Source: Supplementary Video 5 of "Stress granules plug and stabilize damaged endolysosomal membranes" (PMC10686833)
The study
The authors damage endolysosomal membranes in human macrophages derived from induced pluripotent stem cells, using the lysosome-damaging compound LLOMe, and study how stress granules (condensates of RNA and protein) relate to the damage. They also use artificial vesicles, simulations and infection with Mycobacterium tuberculosis.

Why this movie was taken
It is one of five zoomed-in examples (Videos 3-7) cropped from two wider live-cell movies of macrophages treated with 1 mM LLOMe. Magenta is G3BP1-GFP, a stress granule protein. Green is galectin-3-RFP, a cytosolic lectin that binds lysosomal sugars exposed only after membrane damage. The wider movies are maximum-intensity projections of z-stacks from a superresolution microscope, one frame every 20 s; the crop presumably keeps this, but no clock is printed and the start time after LLOMe is not given. Single panel, 18 frames. Scale bar 2 µm. The white arrowhead was added by the authors to point out a place of interest.

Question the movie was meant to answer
Where are the G3BP1 and galectin-3 signals relative to each other after LLOMe, and how does each change over time?

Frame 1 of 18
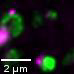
These human macrophages keep their digestive enzymes inside endolysosomes, whose membrane holds in acid and hides a sugar-coated inner face from the cytosol. LLOMe accumulates in these acidic compartments, where, from other work, cathepsin C converts it into polymers that can tear the membrane (PMC12871838). Galectin-3 can then reach the exposed sugars, so it reports a breach large enough to admit protein. G3BP1 normally lies diffuse in the cytosol and, when translation stalls and free mRNA accumulates, condenses with it into stress granules. The experiment asks whether those condensates form at the damaged membranes themselves.

Damage is already under way here. Galectin-3 outlines one endolysosome about 1.5 µm across as an incomplete ring, and fills a compact, much brighter one, probably with more exposed glycan; fainter vesicles carry less. G3BP1 is condensed too: a small punctum sits on the ring's outer rim, a granule about 1.1 µm across, partly cut off by the crop, lies where the ring is open, and another punctum abuts the compact vesicle. In the wider movie, the rim punctum is present before galectin-3 marks anything here, so it need not be a response to this damage, whereas the other two condensates appear as galectin-3 labels their own sites. The two proteins are side by side at the rim and at the compact vesicle, but the large granule partly overlaps a second galectin-3 body. Several faint galectin-3 vesicles have no clear G3BP1 partner. Because this is a projection, apparent contact could include overlap in depth.

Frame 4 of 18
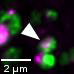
A second endolysosome has probably just ruptured beside the compact damaged one, and a G3BP1 condensate is forming on it almost at once. The site is empty through frame 2. By frame 3, within a nominal 20 s, galectin-3 marks an elongated body about 0.9 µm long, joined to the compact vesicle by a narrow bridge, with weak G3BP1 already on its flank. By frame 4 G3BP1 is stronger and sits against a curved galectin-3 edge, partly overlapping it. As the new body appears, the compact vesicle and its condensate move about 0.15–0.25 µm toward it together, further than the ring does. The two sites may be mechanically coupled, though local flow of cytoplasm could do the same.

The two proteins appear within the same sampling step, so their order is unresolved, but G3BP1 clearly keeps building afterwards. Growth in place suggests that the breach seeds condensation locally, perhaps because leaking acid favours G3BP1 clustering with RNA. An already damaged vesicle moving in, or a tubule from its neighbour, could also explain the sudden galectin-3 signal. The older condensates stay at their vesicles, and the large one by the ring is itself still enlarging, so G3BP1 is not being recruited only to the new site.

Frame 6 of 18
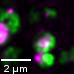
Galectin-3 keeps loading onto the newly damaged endolysosome while its G3BP1 condensate grows, so the two proteins are accumulating together. Over about 40 s nominally, galectin-3 goes from a short curved edge to a brighter cup that runs along one side and the base, with a faint margin beginning opposite, and the labelled body widens from about 1.0 to 1.3 µm. That rounded shape and the steady filling in place favour a separate vesicle rupturing here, and weaken the idea of a tubule or of an already damaged vesicle moving in. Continued galectin-3 gain suggests that the breach still admits protein, so any sealing is probably incomplete.

G3BP1 brightens within the cup and overlaps galectin-3 most strongly at its inner edge. The condensate may be spreading over the torn membrane, but in projection it could equally lie above, below or inside the vesicle. Growth is not confined to the fresh damage: the large granule by the ring reaches about 1.3 µm, and G3BP1 beside the compact vesicle also strengthens, while the small punctum on the ring does not grow. G3BP1 is therefore still condensing at sites damaged minutes earlier.

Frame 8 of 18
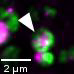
The ruptured endolysosome is now being lined by galectin-3 around most of its circumference, while G3BP1 stays concentrated on one part of it. Over two frames, galectin-3 extends from the original cup along the far side and top, faintly in frame 7 and more clearly in frame 8, leaving a nearly closed but uneven ring about 1.4–1.5 µm across. The arrowhead marks this vesicle. Galectin-3 probably enters through a local breach and binds glycans progressively farther along the inner membrane face; further tearing or slight swelling could contribute.

G3BP1 keeps a dense core that overlaps galectin-3 strongly, and by frame 8 a weaker arm of it reaches across the vesicle toward the opposite side. Its projected area is still rising, but it does not line the rim as galectin-3 does, so a simple coat over the labelled membrane is unlikely. A condensate anchored near the breach would fit, although the hole itself is not visible and projection hides depth. At the compact neighbour, G3BP1 now extends from its side punctum over part of the vesicle, and the large granule by the ring is still enlarging, so older sites keep recruiting G3BP1 too.

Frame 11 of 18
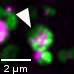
The ruptured endolysosome keeps taking on galectin-3 while its G3BP1 signal broadens more slowly, so both responses are still developing about a minute (nominally) after the ring nearly closed. Galectin-3 strengthens along the lower rim away from the first-labelled edge, and a faint margin extends outward on the upper and far sides, widening the labelled body from about 1.45 to 1.65 µm. Osmotic swelling of a leaky vesicle could do this, but so could dim membrane becoming visible as lectin accumulates. Galectin-3 also mottles the vesicle's face, probably from labelled membrane above or below, or from bound glycans inside.

G3BP1's arm toward the opposite side fills in, and by frame 11 it forms a patchy band across the vesicle's projected interior, still dense toward the original edge. The condensate therefore spreads across the vesicle rather than around its rim. It may be flattening over the upper or lower surface, adding new clusters, or entering the lumen; projection cannot separate these. The older condensates have nearly stopped growing, the largest at about 1.45 µm, so recruitment is slowing at old and new sites alike.

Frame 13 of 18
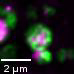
The damage response on this endolysosome is slowing: galectin-3 still fills in the last weakly labelled side, but the G3BP1 patch has stopped spreading noticeably. Over a nominal 40 s, the faint galectin-3 cap on the upper and far sides becomes fuller, while the labelled body widens only slightly. Lectin is probably still reaching exposed glycans away from the original edge, so this gives no sign that the membrane has resealed.

G3BP1 keeps roughly the same extent within the galectin-3 outline, but by frame 13 its strongest overlap with galectin-3 lies nearer the vesicle's middle than the first-labelled edge. The condensate may be rearranging, or the vesicle may have turned slightly under it; one frame of change in projection cannot distinguish these. Either way, the case for a fixed anchor at that edge is weaker. The ring, its G3BP1 and the compact neighbour shift slightly together, and the older condensates remain beside their vesicles.

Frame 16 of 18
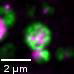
Galectin-3 is evening out over the ruptured endolysosome, while its G3BP1 condensate holds a steady size. Over a nominal minute, lectin strengthens on the last faint side, mostly by frame 14, and the label becomes nearly continuous around a body of about 1.7 µm, with little further widening. It is no longer only a ring: the vesicle's face is mottled and about as bright as its rim. More lectin may be entering, or lectin already inside may be redistributing among glycans. Redistribution would not need an open breach, so continued labelling here says little about resealing.

G3BP1 stays as a main patch with a smaller cluster beside it, both inside the galectin-3 outline and neither spreading to the rim nor dispersing. The condensate therefore outlasts its growth phase, although its depth relative to the membrane remains unknown. The older condensates also persist and drift much as the ring does, so the shared movement at this stage probably reflects the cell or stage and is not by itself evidence of tethering. The compact neighbour, by contrast, is losing galectin-3 signal, with its bright core smaller than when the new vesicle ruptured. Lectin loss, bleaching or a change in depth could explain that.

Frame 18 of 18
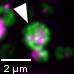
The ruptured endolysosome and its G3BP1 condensate have reached a near-steady state. Over this nominal 40 s, galectin-3 covers almost the whole outline and face at about 1.7–1.8 µm, and G3BP1 remains a patch within it. G3BP1 looks more evenly mixed with galectin-3 in frame 17, then more compact in frame 18, which is within frame-to-frame variation. The compact neighbour's galectin-3, already shrinking for several minutes, drops more sharply in the last frame. Other old galectin-3 vesicles have faded as well, so bleaching, lectin loss and a change in depth cannot be separated.

Across the movie, both proteins appear on this vesicle within one sampling step, then follow different courses. Galectin-3 spreads over the whole vesicle, whereas G3BP1 grows into a localized patch that persists for roughly five minutes without dispersing. In the wider movie the cell's diffuse G3BP1 signal nearly halves over this time, so a steady patch may still be gaining some protein against bleaching or depletion. A condensate wetting the damaged membrane could help stabilize or plug the breach, but that is a guess. The vesicle neither collapses nor loses its galectin-3, and lectin retention cannot show whether the hole has closed.

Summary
Endolysosomes keep acid, enzymes and lumenal glycans behind their membrane. Once LLOMe breaches it, galectin-3 binds the exposed glycans, and G3BP1 condenses beside or on the damaged organelle. Times are counted from frame 1 at 20 s per frame; the crop matches the last 18 frames of the wider movie (Video 1), which keeps that spacing.

At 0 s, a ring-shaped and a compact endolysosome are already damaged, with G3BP1 condensates against them. By 40 s (frame 3), galectin-3 and weak G3BP1 appear at a previously empty site next to the compact vesicle, probably a fresh rupture, and the compact vesicle shifts about 0.2 µm toward it. Galectin-3 forms a cup by 100 s, a nearly closed ring by 140 s and an almost continuous, mottled cover by about 260 s, while the labelled body widens from about 0.9 to 1.7–1.8 µm. G3BP1 builds a dense core and spreads into a patch by about 200 s, then holds until 340 s. The older condensates stay with their vesicles but are not static: the largest grows from about 1.1 to 1.45 µm by 200 s, and the one at the compact vesicle spreads partly over it. That vesicle loses galectin-3 signal throughout. Local condensation may help stabilize torn membrane, but neither plugging nor repair is shown.

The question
Partly answered. G3BP1 condensates lie at galectin-3-positive endolysosomes, either abutting them (frame 1 onward) or overlapping them in projection (the new rupture, frames 4–18). Several faint galectin-3 vesicles have no clear G3BP1 partner, so the pairing is not universal. One small punctum on the ring was there before any local damage in the wider movie, so not every contact is a damage response. At the new rupture, both signals are absent in frame 2 and present in frame 3. Galectin-3 then spreads over the vesicle until about frame 14–16, whereas G3BP1 grows as a localized patch until about frame 11 and persists to frame 18. Which came first is unresolved at 20 s sampling, and projection cannot place G3BP1 inside, above or below the vesicle. In the companion single-section movie at 1 s per frame (Video 8), both proteins appear within about 2 s inside the outline of one vesicle that had been dark; galectin-3 then fades while G3BP1 keeps rising. Near-simultaneous entry into the lumen is therefore plausible here too, but not shown. Repair and causality are not tested.

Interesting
Galectin-3 labels the new vesicle from one edge onward over more than three minutes (frames 3–14). Entry through a local breach, progressive tearing or swelling could explain this. I am confident of the asymmetry but not its cause. Fast single-plane imaging with a membrane dye and a preloaded lumenal dextran would help separate them.

Condensates grow at old and new damage sites together and level off at about the same time (frames 8–11), while the punctum that predates the damage does not grow. A shared limit, such as the cell's supply of free G3BP1 or RNA, could set the plateau, but so could bleaching, since diffuse G3BP1 signal falls throughout. I have moderate confidence in the pattern and low confidence in the cause. Imaging many ruptures at lower light dose, with a bleaching control, would test it.

The new rupture appears touching an already damaged vesicle (frame 3), which moves toward it as it appears. Leaked contents or a membrane contact might promote neighbouring damage, but LLOMe could rupture both independently. Confidence is low from one event. Rupture positions could be compared with randomized lysosome positions, and one lysosome could be damaged by laser while its neighbours are watched.

